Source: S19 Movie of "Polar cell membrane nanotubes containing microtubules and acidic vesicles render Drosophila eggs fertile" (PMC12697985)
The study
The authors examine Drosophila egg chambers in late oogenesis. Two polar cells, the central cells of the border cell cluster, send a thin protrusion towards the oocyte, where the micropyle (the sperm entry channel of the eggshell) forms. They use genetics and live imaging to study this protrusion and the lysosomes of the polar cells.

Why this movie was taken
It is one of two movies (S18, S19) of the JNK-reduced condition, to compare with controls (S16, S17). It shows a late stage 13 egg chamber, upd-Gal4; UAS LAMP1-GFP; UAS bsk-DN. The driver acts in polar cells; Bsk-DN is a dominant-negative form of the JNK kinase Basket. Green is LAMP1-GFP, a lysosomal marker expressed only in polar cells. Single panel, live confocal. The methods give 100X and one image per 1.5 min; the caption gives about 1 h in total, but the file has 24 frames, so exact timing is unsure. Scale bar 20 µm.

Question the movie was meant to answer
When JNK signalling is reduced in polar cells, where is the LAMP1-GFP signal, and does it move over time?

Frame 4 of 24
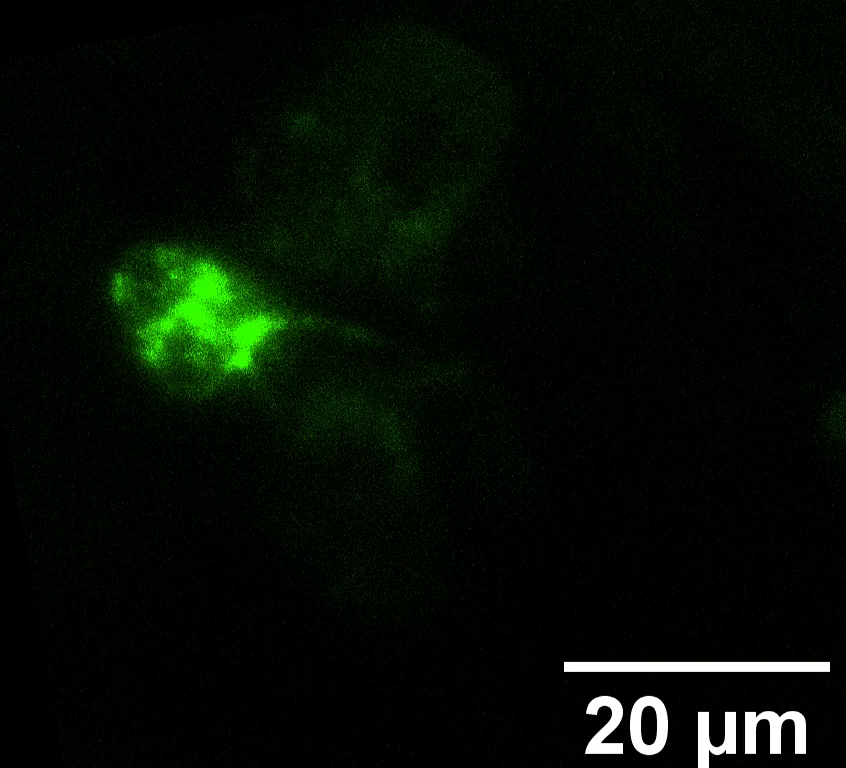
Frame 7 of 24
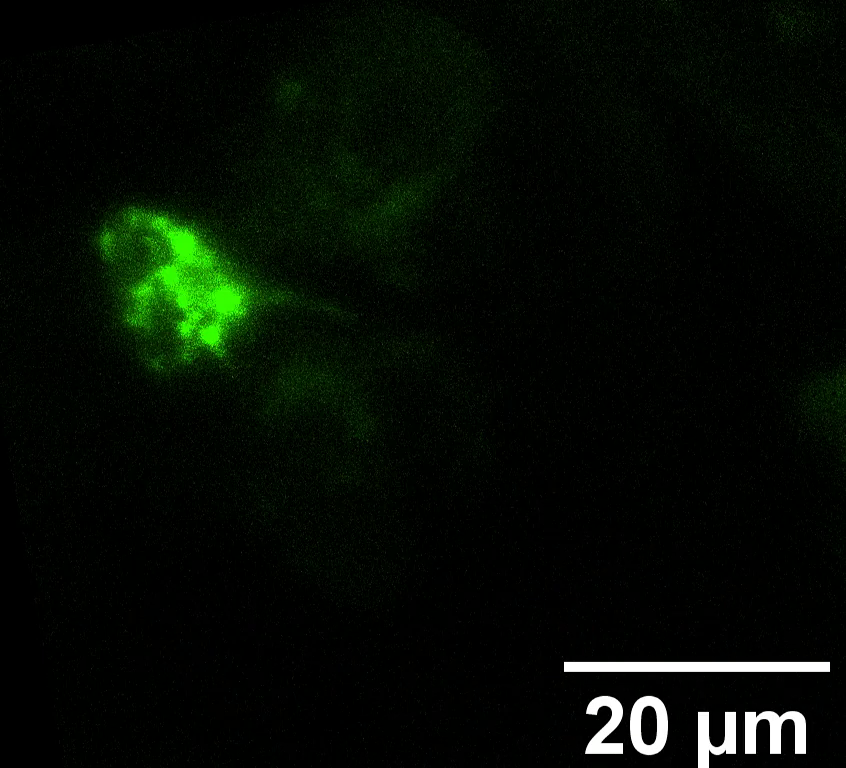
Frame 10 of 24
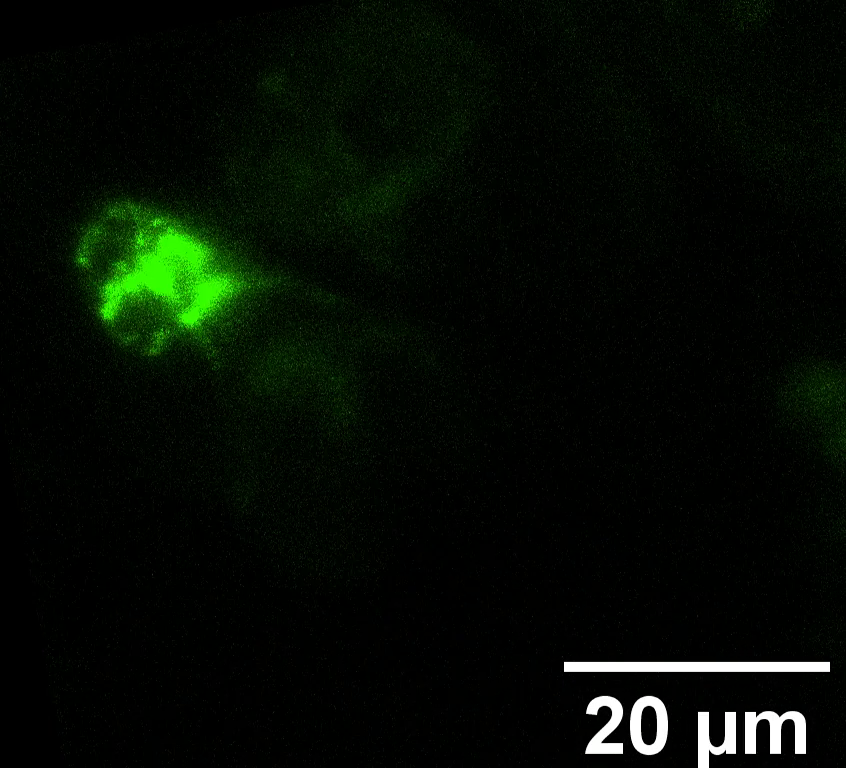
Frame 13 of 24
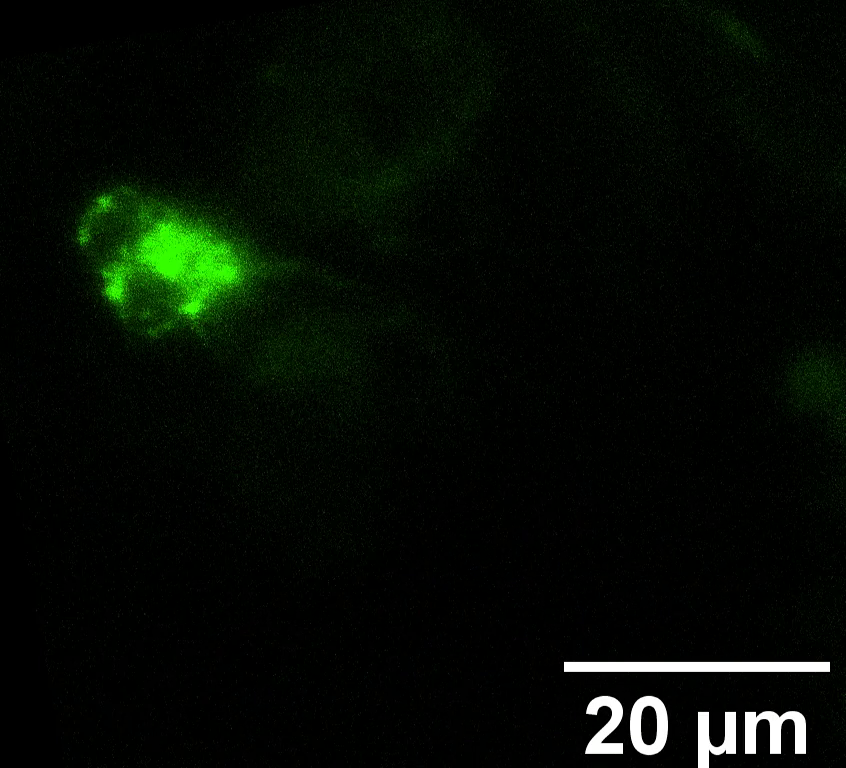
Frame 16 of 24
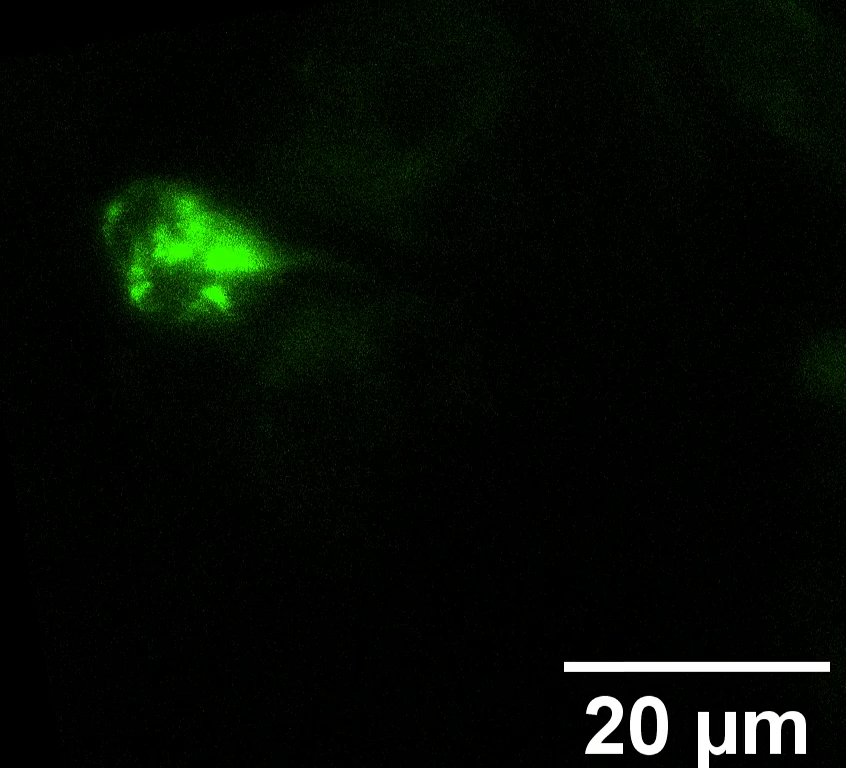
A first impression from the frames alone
A second, short LAMP1-bearing spike leaves the lower polar cell beside the main protrusion. The notes treat the shared protrusion as the only process. In the close-ups a thin spike about 2-3 µm long points obliquely away from the main protrusion, toward the dim lower neighbour. It is clearest in frames 6, 9, 10, 13 and 15 and keeps roughly the same place on the cell as the tissue moves. The lower lysosomal body sits at its root in most of these frames. It is not resolved after frame 16. It could be a side branch, a separate protrusion of one polar cell that failed to join the shared one, a membrane fold squeezed between neighbouring border cells, or a retraction fibre. If real and specific to reduced JNK, it would point to a defect in protrusion number or cohesion as well as in lysosome position. The shape and persistence are seen; its identity and any link to JNK are guesses.

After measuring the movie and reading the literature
Side spike is real; one control has it
A faint 2-3.5 µm side spike leaves the lower fly polar cell in the one JNK-reduced chamber filmed, but the one comparable control chamber shows a longer one (about 6-7 µm), so the spike gives no sign of a JNK effect.

Two tests the reader's idea needs could not be run: no membrane marker shows whose process this is, and there is only one Bsk-DN chamber and one matched control. S18 and S19 are one recording with and without transmitted light, as are S16 and S17 (correlation 0.97-0.98).

The spike itself is there, in 1 of 1 Bsk-DN chamber and 12 of 24 frames. It sits at the protrusion-facing lower corner of the lower cell in frames 4-15, strongest in 6, 9, 10 and 13-15. It is 1.30-1.78 times brighter than the mean of its flanks in all 12 frames, and at least 1.2 times the brighter flank in 11 of 12. By eye it is about 2-3.5 µm long. Against this, the opposite sector passes 1.3 in 1 of 24 frames, ring peaks of similar prominence occur elsewhere on the rim, and frame 15 has a motion tear. The direct view and the fixed corner during drift carry the case.

The suggested JNK link is not supported. The matched control, S17, has a filament on the same side of the main protrusion, about 6-7 µm long at first, visible by eye through about frame 13 and then as a stub. Its ring peak is found in 17 of 20 frames. Its flank contrast is at least 1.3 in 15 of 20 frames, but against the brighter flank it reaches 1.2 in only 11 and falls below 1 in 5. Its angle also differs, about 30° against 50-74°. Two further controls, S13 and S14, show no side process, at low resolution. A difference in frequency cannot be excluded.

The best reading, inferred, is an ordinary corner or tail of polar cell membrane between border cells. Fas III in control panels fans out in several lines beside the main protrusion, but those lines are not shown to be the same structure. A faintly labelled border cell edge is the main rival, supported by a triangular outline beside the S17 filament. An unmerged second protrusion is less likely, since the spike points away from the micropyle. Loss after frame 16 is not shown to be retraction, because the main protrusion and total signal fade too.

The paper says two thin protrusions probably merge and that Bsk-DN does not impede nanotube formation. The passages read mention no side spike, and searches found no paper on one. What is left is a small anatomical note from two chambers.

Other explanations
1. Weak GFP in a border cell, its edge seen side-on: about 20%. FOR: dim neighbours are visible in S19, and in S17 the filament forms one edge of a faint triangular outline. AGAINST: in S19 the spike is continuous with the polar cell corner and does not outline the dim neighbour. 2. A second apical protrusion that failed to merge: about 10%. FOR: two thin protrusions are described in late stage 11. AGAINST: it diverges by about 50-70° and points away from the micropyle. 3. Scan, compression or haze artefact: about 3%. FOR: frame 15 is torn; opposite-sector false positives. AGAINST: same site in 12 consecutive frames during more than 100 pixels of drift over the movie. 4. Retraction fibre: about 2%, no test possible. Separately, an effect of reduced JNK on protrusion number or cohesion, whatever the identity: about 5%. AGAINST: the matched control has a longer process. A difference in frequency cannot be excluded with 1 chamber against 1.

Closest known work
PMC12697985 (source, opened): nearest. Same: paired thin protrusions that probably merge, and Fas III side lines in controls at the same stage. Differs: no side spike reported or measured. PMC6922378 (Dlg5, opened in passages): lateral surfaces between border cells and polar cells and Fas3 at the polar cell-polar cell interface, in migrating clusters; no side process in the passages read. It cites Llense and Martin-Blanco 2008 (JNK and border cell cluster integrity), which I did not open. PMC8129793, PMC10693066, PMC8495938: seen as abstract openings only. Left as new: only that a LAMP1-GFP-bearing side process can be seen live, in two chambers.

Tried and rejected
A Hessian ridge map gave uninformative contours. A first tracing script gave no output and was rewritten. Automatic length wandered and was replaced by a grid reading by eye. Ring-peak prominence alone was rejected as a detector because comparable peaks occur elsewhere on the rim. S18 and S16 were rejected as independent repeats. Retraction after frame 16 was rejected as unproven. Brightened views of S16 and S18 are washed out by transmitted light and were not used.

